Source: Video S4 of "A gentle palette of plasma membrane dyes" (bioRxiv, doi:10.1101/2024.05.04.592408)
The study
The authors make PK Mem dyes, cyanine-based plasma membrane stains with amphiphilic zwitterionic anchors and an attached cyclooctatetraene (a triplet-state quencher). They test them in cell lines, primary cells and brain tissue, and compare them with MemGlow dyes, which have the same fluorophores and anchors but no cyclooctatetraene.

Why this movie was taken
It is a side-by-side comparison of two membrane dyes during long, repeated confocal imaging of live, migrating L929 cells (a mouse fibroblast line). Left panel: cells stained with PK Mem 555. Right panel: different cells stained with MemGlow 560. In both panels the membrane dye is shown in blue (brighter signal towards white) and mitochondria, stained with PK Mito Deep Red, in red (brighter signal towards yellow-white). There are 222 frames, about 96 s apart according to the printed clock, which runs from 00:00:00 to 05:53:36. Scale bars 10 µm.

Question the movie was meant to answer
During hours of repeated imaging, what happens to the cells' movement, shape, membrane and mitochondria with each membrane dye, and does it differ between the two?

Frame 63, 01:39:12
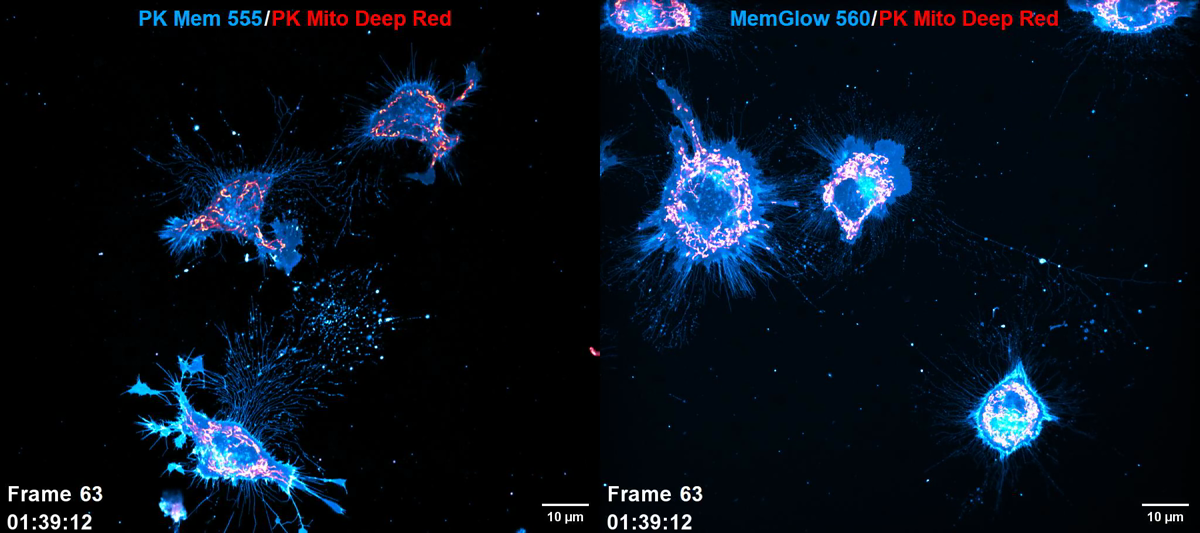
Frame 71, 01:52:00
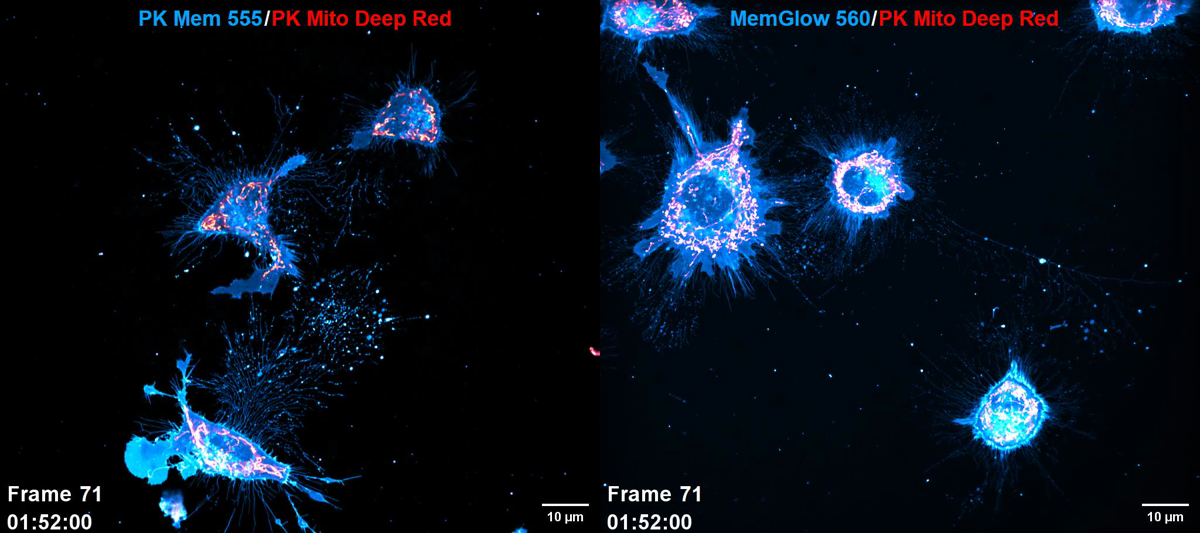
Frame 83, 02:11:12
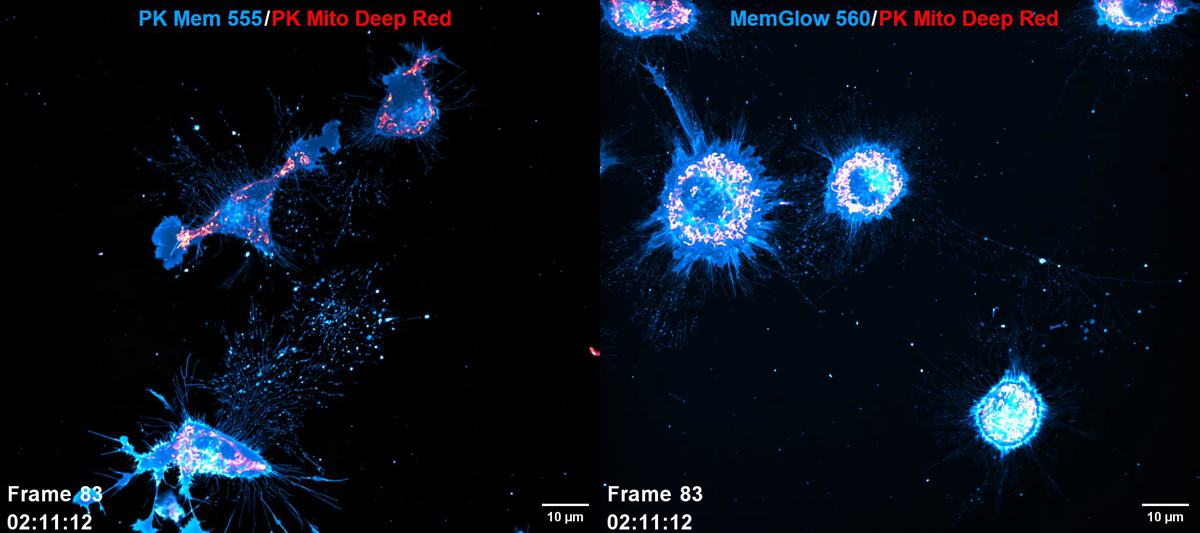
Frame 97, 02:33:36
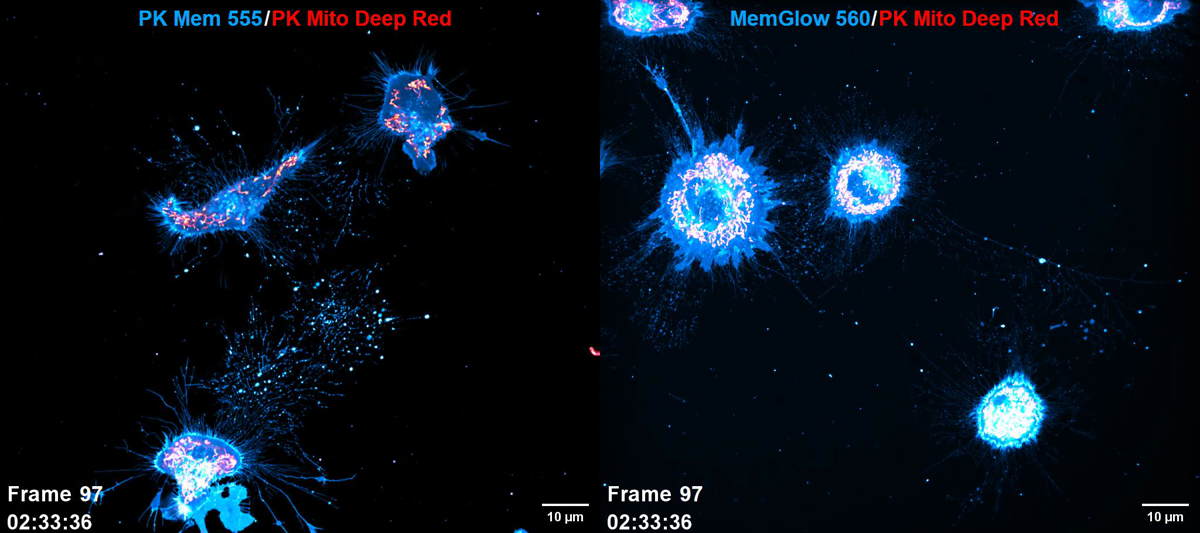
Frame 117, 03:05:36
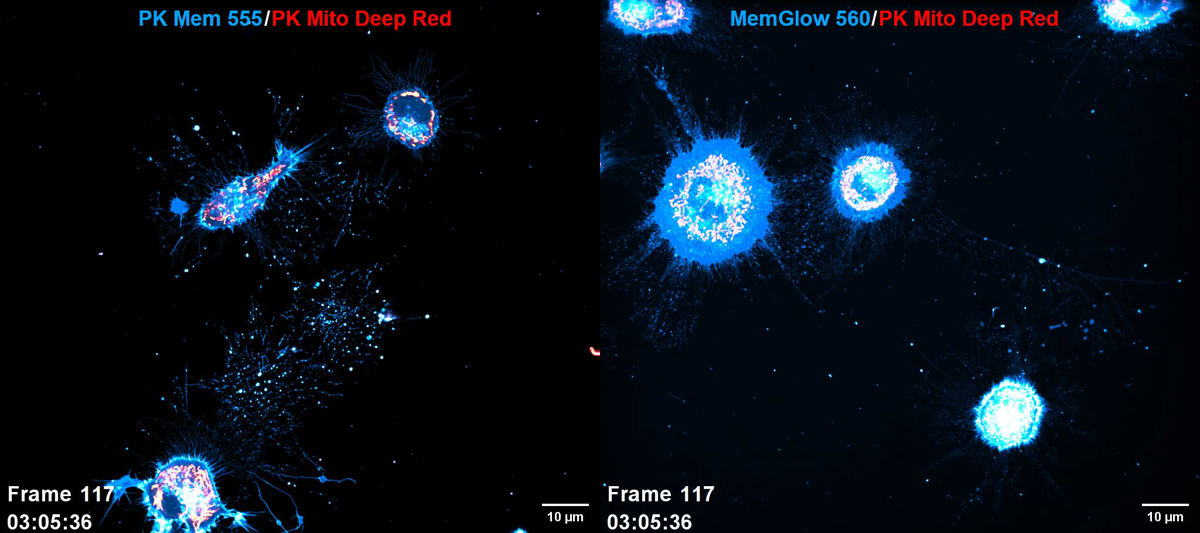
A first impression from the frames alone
Loss of polarity followed by symmetric skirt spreading comes before sudden failure. Seen: both cells lose directed fronts by about frame 83, gather their mitochondria around a central nucleus, and later spread a smooth rim all round. The rim collapses only when PK Mito is released (about frames 121-124 in the large cell, 131-140 in the smaller one). A dying cell would be expected to shrink or bleb, but these gain spread area while losing direction. Inference: damage may first disable front-rear competition, through contractility, membrane tension or Rac/RhoA patterning, while actin assembly and ATP supply still work. That would give a sublethal stage roughly an hour before lysis, in which cells look viable and well spread but have stopped migrating. Few cells and the lack of an unilluminated control limit this.

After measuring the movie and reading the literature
Two dying cells spread slightly before failing
In one movie, two of three fully visible fibroblasts stained with the harsher membrane dye shrank, rounded and stopped moving, then spread a smooth rim on all sides in the last 6 to 27 minutes before their mitochondrial dye was released; the cause was not tested, and a surviving control cell could also gain area all round.

What cannot be tested comes first. The files contain no permeability, calcium, actin or tension signal, no unilluminated or unstained cells, and no light-off period. Mechanism and reversibility in the MemGlow cells are therefore open. A further test came out partly against the finding: the numerical skirt criterion is also met by a surviving PK Mem cell.

The first reader joined two stages. In 3 of 3 whole MemGlow cells, directed lamellae withdraw, the outline rounds and movement stops. Area falls, as the paper's word 'shrinkage' says: before any skirt it is about 14%, 34% and 31% below the median of frames 10-50.

The skirt is later, and appears in 2 of 3. The large cell gains ground in up to 24 of 24 angular sectors in windows starting near frame 110, and the small cell likewise in windows starting near 117. Gains are 10-17% and 16-26%. The third cell gains only 7-8%, in at most 14 sectors, and fails the criterion. Static debris shows no focus jump.

In both skirted cells the spreading precedes the release of mitochondrial dye, at frames 121 and 136, by about 6-11 and 26-27 minutes, not an hour. The rim begins to break up shortly before release. Afterwards the texture changes but the large footprint remains.

Is this specific to dying cells? Not shown. One of two PK Mem cells tracked becomes equally round at frames 112-122 and re-extends lamellae. The same cell later gains area in up to 21 sectors with almost no loss, and survives. To the eye its rim is narrow, spiky and brightening rather than a wide smooth sheet, so the appearance differs, but that is a judgement rather than a measurement.

Weakened retraction with residual extension is my leading inference, at about 40%. Light of 540-585 nm is known to relax fibroblast forces before shape changes, though without spreading (PMC4686977). Lower membrane tension (PMC6594980), early ion entry (PMC10987646) and ordinary respreading remain open. Damage to Rac/Rho patterning, and intact ATP supply, are untested.

Figure 4C jumps from frame 47 to 139 and the supplement's still is frame 88, so the paper reports shrinkage and death but not the skirt. No other movie can test it; S5 cannot. What is left as new is a late smooth rim in two cells of one field, worth a permeability dye and a light-off control, not yet a stage of phototoxic death.

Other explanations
1. Membrane tension or area change from oxidised lipid or dye loading. For: lower tension gives lamellipodia at many sites and poor motility (PMC6594980). Against: a ferroptosis model has lipid peroxides raising tension (PMC10987646); footprint is not total membrane area. About 20%.
2. Early necrotic ion and water entry, so the skirt is already part of dying. For: lead of only 6-27 min; ion influx and swelling precede permeabilisation in ferroptosis. Against: that literature shows blebs, balloons and rounding. Not testable without dyes. About 25%.
3. Ordinary slow respreading of a rounded cell, unrelated to damage. For: PK upper-right cell gains area in up to 21 sectors and survives. Against: it lacks the wide smooth sheet by eye. About 20%.
4. A field-wide disturbance. For: area rises in three cells within about 6 frames (114-120), even though the third is not a skirt. Against: the top-left cell gains at about 137-146; common light dose also suffices. About 15%.
5. Focus or display change: main cause rejected; a small change in cell height in one plane is not excluded. About 7%.
The list overlaps, so values need not sum to one.
Polarity loss as a damage-specific stage: not supported. The PK upper-right cell becomes as round (CV 0.07, frames 112-122) and re-extends lamellae by 124-130.

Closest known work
Nearest: PMC4686977 (opened). Same: fibroblasts, green-yellow light, a mechanical change hidden before visible damage. Different: no membrane dye, no significant spreading, area later falls. What is left as new: the late smooth skirt in 2 of 3 cells, and its order relative to dye release. 
PMC6594980 (opened): peptide lowers tension, lamellipodia at many sites, less motility; no light or death. 
PMC10290115 (opened): photoswitchable amphiphile alters membrane area (about 2% in erythrocytes) and cell shape; no pre-lytic skirt. 
PMC8718804 (opened): motility as a sensitive phototoxicity readout; no spreading stage. 
PMC10987646 (opened): ferroptosis order with ion influx, swelling, blebs and balloons. 
PMC6994697 (opened): lytic death with blebs and swelling while adherent; no skirt in passages read. 
PMC8167089 (abstract only): calcium rise before bursting.

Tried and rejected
Skirt as a feature seen only in MemGlow cells: rejected numerically, one surviving PK cell passes the same criterion, though it looks different by eye. Skirt in all three MemGlow cells: rejected, third fails the criterion. Focus, drift or display jump: debris unchanged. Threshold inflation: gain persists at several thresholds and in a rim-relative contour. Rim as retraction fibres only: survives 10-px opening. Mitochondrial contraction as evidence: confounded, because bright membrane displays white. Release timing in third and top-edge cells: unusable, saturated or clipped. PK masks depend on dim, brightening display (thresholds 50-100). Early large-cell area may include neighbouring processes.

